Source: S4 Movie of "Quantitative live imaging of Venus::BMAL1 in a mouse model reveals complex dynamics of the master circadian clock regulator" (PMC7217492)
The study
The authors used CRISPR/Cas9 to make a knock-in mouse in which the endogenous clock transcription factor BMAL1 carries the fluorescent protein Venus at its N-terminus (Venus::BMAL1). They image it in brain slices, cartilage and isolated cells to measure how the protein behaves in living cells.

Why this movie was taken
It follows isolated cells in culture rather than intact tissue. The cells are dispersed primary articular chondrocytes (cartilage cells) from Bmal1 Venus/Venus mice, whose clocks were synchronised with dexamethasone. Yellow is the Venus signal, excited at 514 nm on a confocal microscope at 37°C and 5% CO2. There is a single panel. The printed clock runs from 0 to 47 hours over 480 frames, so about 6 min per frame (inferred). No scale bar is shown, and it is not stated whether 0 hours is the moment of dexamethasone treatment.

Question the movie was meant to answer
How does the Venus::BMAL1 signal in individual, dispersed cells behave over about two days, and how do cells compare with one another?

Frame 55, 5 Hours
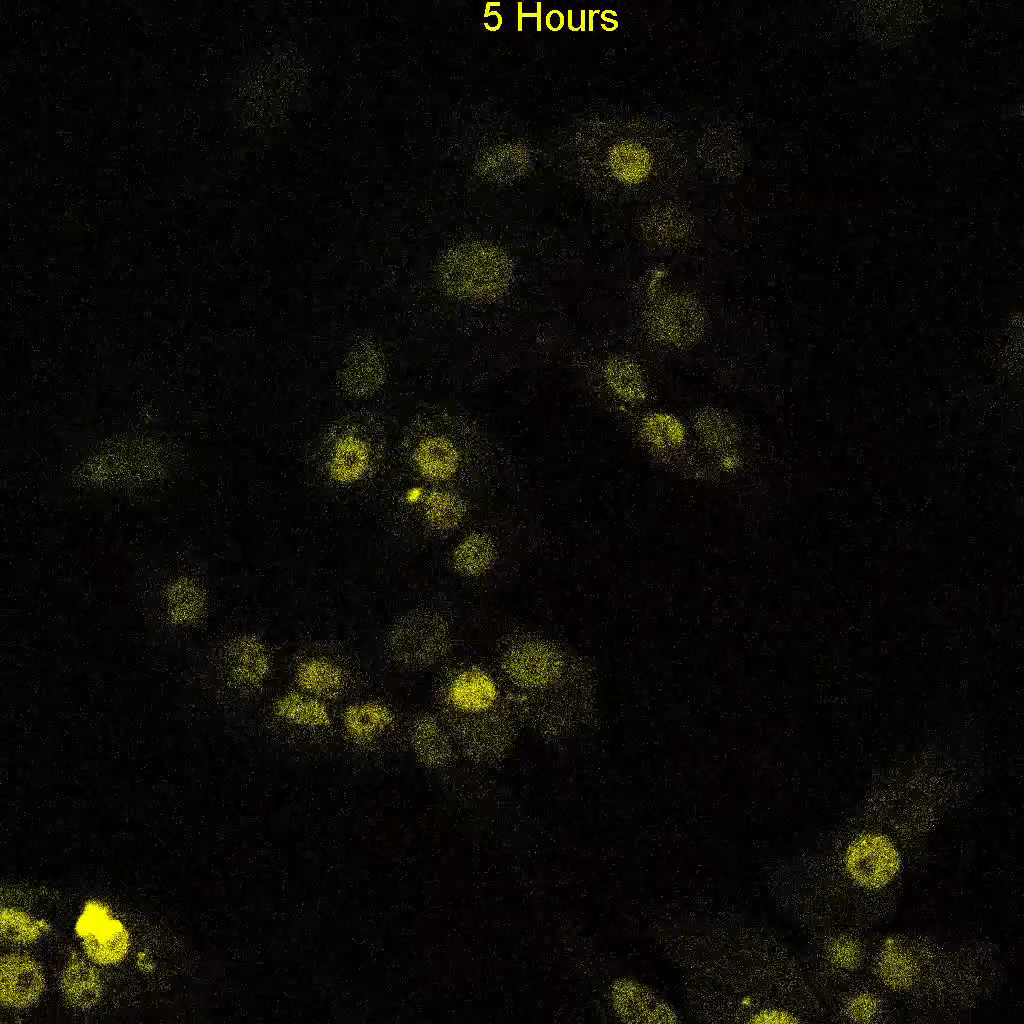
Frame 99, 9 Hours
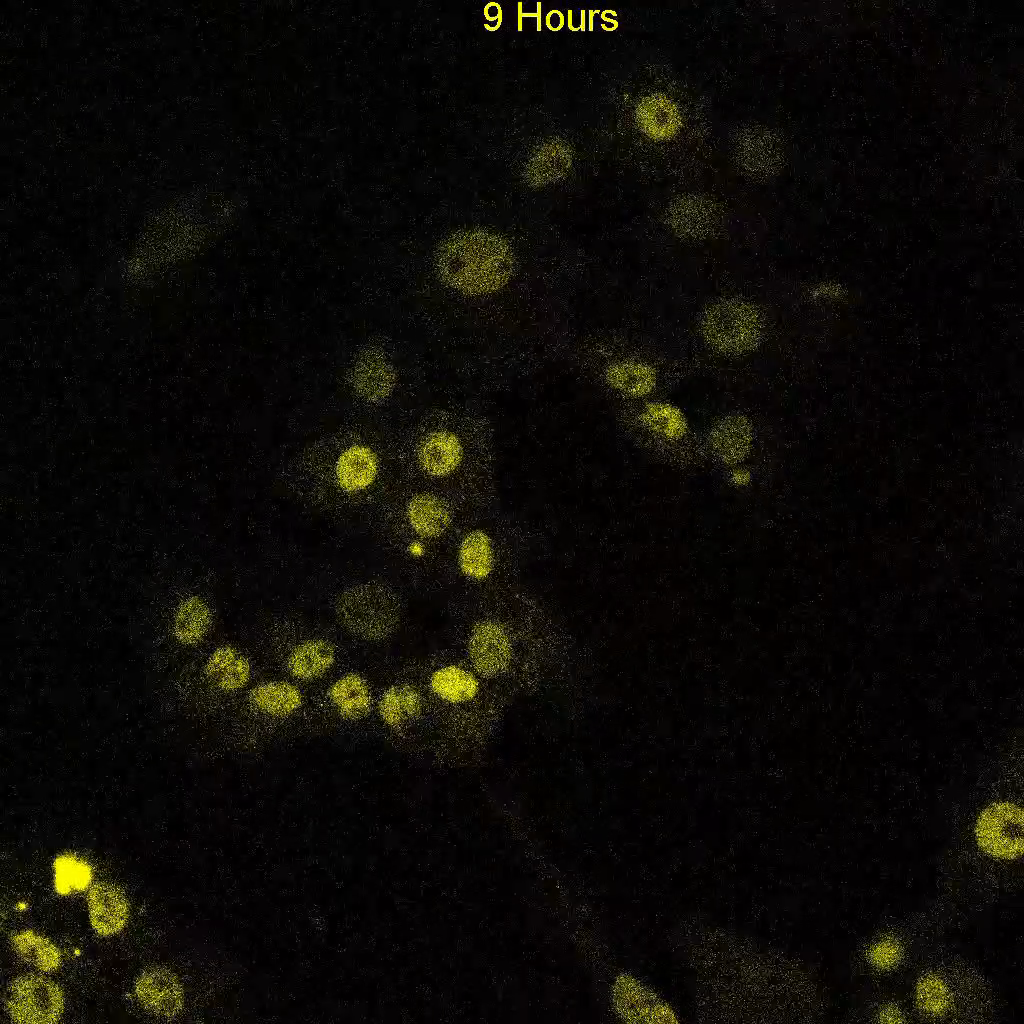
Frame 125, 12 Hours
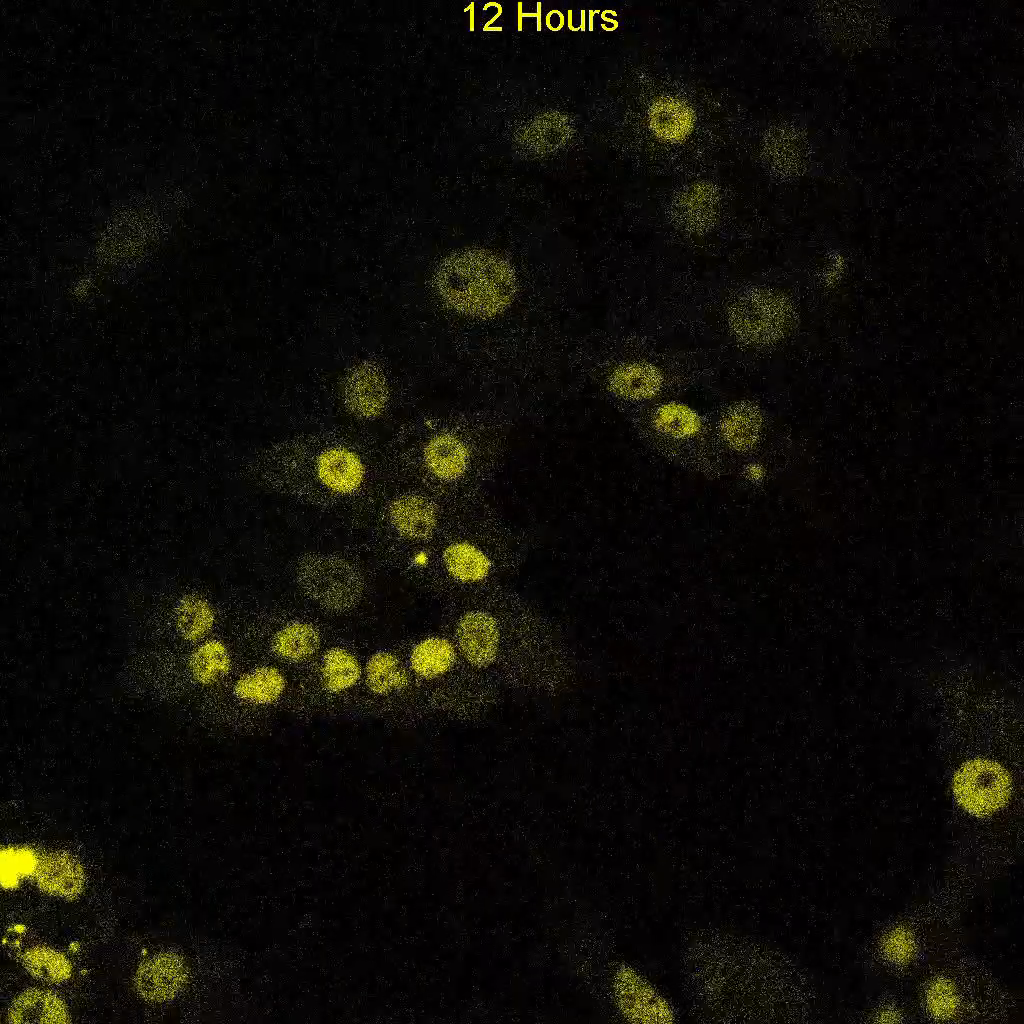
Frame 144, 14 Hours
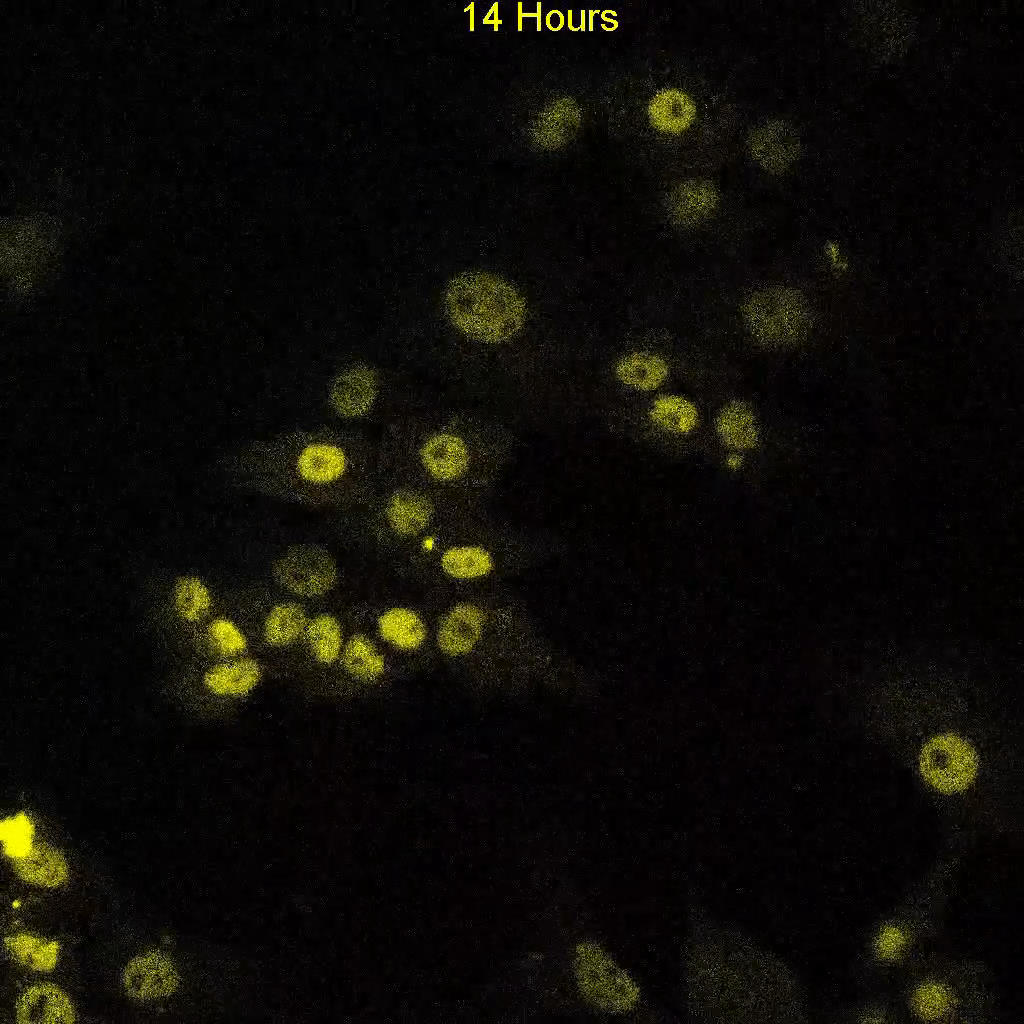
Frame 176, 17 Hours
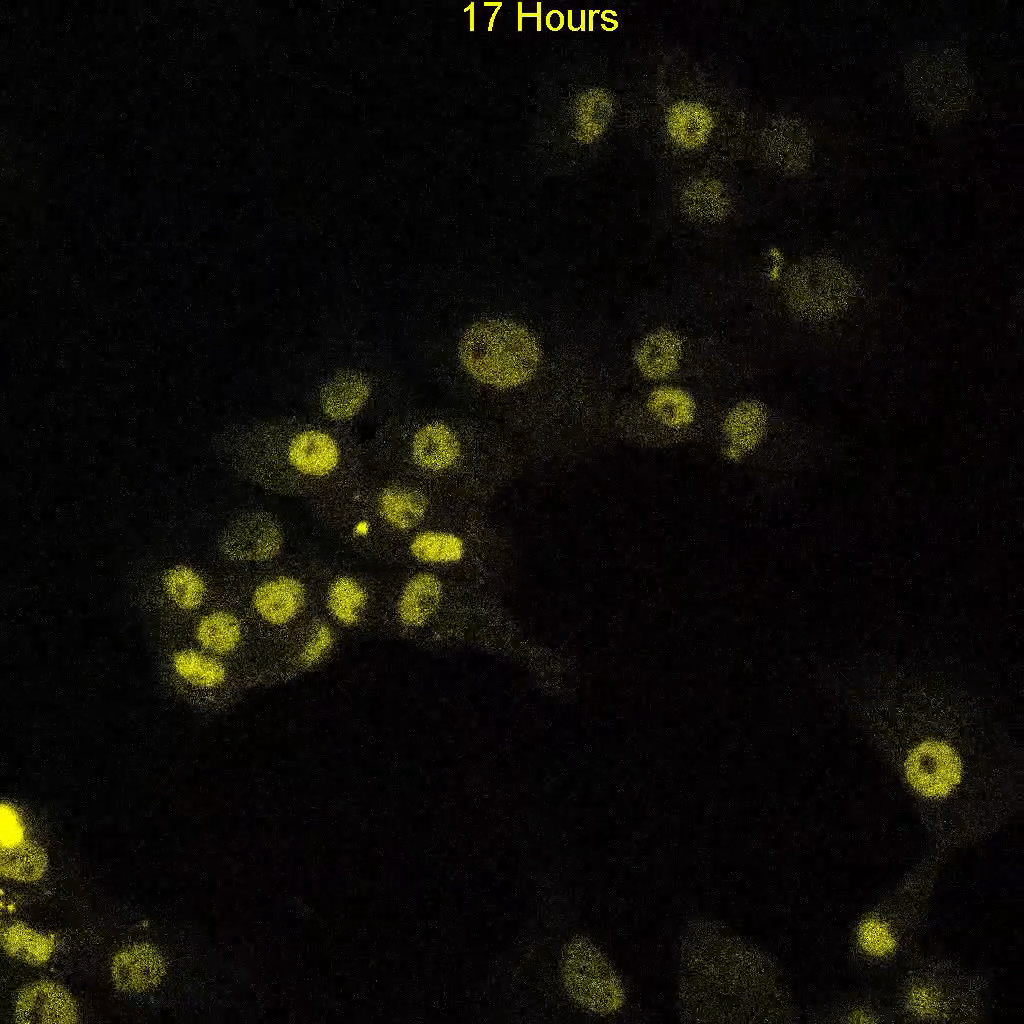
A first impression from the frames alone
Two shared BMAL1 rises about a day apart, the second much smaller than the first. My notes record most nuclei gaining 40-50% from about 5 to 12-14 hours, then 10-20% between about 28 and 37 hours. A dexamethasone-set circadian wave should recur at this spacing. The unequal sizes are the unexplained part. The first rise may be a one-off recovery from handling or a glucocorticoid transient on top of a shallow clock wave. Alternatively, single cells may drift apart so the average damps, or each cell's amplitude may fall. The decline between the two rises is weak, so the protein may plateau rather than swing.

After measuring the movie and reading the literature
Clock protein rises twice about a day apart
In cultured mouse cartilage cells, the nuclear signal of the clock protein BMAL1 climbs by about half after an early dip and by about a fifth a day later, as a shallow daily rhythm would, but the smaller size of the second rise disappears once each nucleus is compared with its own cytoplasm.

The decisive controls, untreated cells, clock-dead cells and an inert nuclear marker, are absent and cannot be made from these files. The test of the odd part of the finding, the unequal sizes, came out against it.

What is seen, in one field of one movie: after removing duplicate and doubtful tracks, 16 of 19 nuclei brighten from 4 to 13 h (median 1.51-fold), 9 of 18 from 13 to 27 h (1.00), 16 of 18 from 27 to 37 h (1.24), and 5 of 24 from 37 to 46 h (0.89). The second rise is shared: none of 2000 randomly time-shifted versions reached it. So there are two rises about a day apart, with a plateau between them.

The first reader missed the opening dip. Between 0 and 4 h, 15 of 16 nuclei dim, to 0.79. The first rise climbs out of this dip; from 0 to 13 h the net gain is 1.18. But cytoplasm dims equally, so the dip may be optical.

The unequal size is fragile. In raw intensity the first rise is larger (6 of 8 paired tracks, p=0.039). Divided by each cell's cytoplasm, both rises are 1.25-fold, and the first is larger in only 2 of 8. Neither ratio rise is individually significant (14 of 19, p=0.06; 13 of 18, p=0.10). Part of the second rise arrives at a single codec keyframe, frame 301; after it, nuclei still gain 1.08 (20 of 23) but the ratio does not clearly rise (13 of 23). Nuclear area also shrinks. In favour of real protein change, cytoplasm is flat during the second rise and moves opposite to nuclei afterwards, and bright specks do not brighten.

Loss of synchrony probably contributes: freely timed rises are 1.78 and 1.45, and fibroblast populations are known to damp this way. Falling amplitude in each cell is not supported by the ratio data.

The paper plots only autocorrelations for these cells, but its cartilage explants show the early drop and two peaks, the later smaller. The same allele in lung fibroblasts rises from 28 to 40 h after dexamethasone, similar timing if 0 h is near treatment, which is not stated. In S3 the second rise is not smaller.

I conclude that most tracked nuclei share a shallow wave, probably circadian. The unequal sizes are not established, and cause is untested. What is new is only a mean time course for dispersed chondrocytes.

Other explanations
1. Optical or codec change makes the unequal sizes (about 20%). For: cytoplasm falls with nuclei at 0-4 h (0.79 each), the size difference vanishes in N/C, step at frame 301, area and sharpness effects. Against it making the whole of rise 2: cytoplasm 1.02 at 27-37 h and opposite to nuclei at 37-46 h; specks steady. Cytoplasm is an imperfect reference, being mostly autofluorescence in spectral images and affected by cell spreading.
2. Loss of synchrony damps the average (about 10% as main cause). For: established in fibroblasts (PMC3315561); 24 h phase coherence 0.50 in 8 tracks; freely timed rises narrow the gap to 1.78 (n=20) against 1.45 (n=16). Against: a gap remains in raw intensity (p=0.012; paired n=9, p=0.027), and 16 of 18 still rise together. Free timing inflates both values.
3. Falling amplitude within each cell (about 5%): paired raw data fit (6 of 8) but paired N/C data do not (2 of 8).
4. Regrowth to a plateau with no clock (about 5%): does not predict the shared rise at 27-37 h and later fall.

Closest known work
PMC7217492 (opened; source paper, nearest): same protein, early drop and damped peaks in cartilage explants. Differs: tissue average; no mean trace for dispersed cells.
PMC8983044 (opened): same allele, dexamethasone-treated lung fibroblasts, rise from 28 to 40 h. Differs: FCS every 4 h from 24 to 48 h, population means rather than tracked cells, first day absent.
PMC8213786 (opened): PER2/CRY1 knock-in single cells; marks the first 24 h as a possible acute dexamethasone response. Differs: other proteins, human cells.
PMC3315561 (opened): population damping by desynchronised, undamped fibroblasts. Differs: PER2::LUC, weeks.
PMC12218236 (opened, passages only): BMAL1 in SCN slices; says peripheral tissue rhythms damp rapidly when isolated. Differs: SCN, no dexamethasone cells.
LEFT AS NEW: only the mean time course of tracked, dispersed chondrocytes in one field, with its 0-4 h dip.

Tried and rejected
A full-resolution segmentation gave no output and was replaced by half resolution. The 20th-percentile background rose 1.37 with rise 1; a ring avoiding neighbouring nuclei gave 1.17, 1.15 after clean-up. A general keyframe artefact was tested: step signs are mixed (mean +1.8%), but frame 301 is a real step. Rise 2 is not predicted by rise 1 per cell (n=11, rho 0.18, p=0.59; weak test). Period fits scatter from 17.5 to 33.5 h on 8 tracks. My earlier view that the dip is mainly biological and explains the unequal sizes was narrowed after a check.

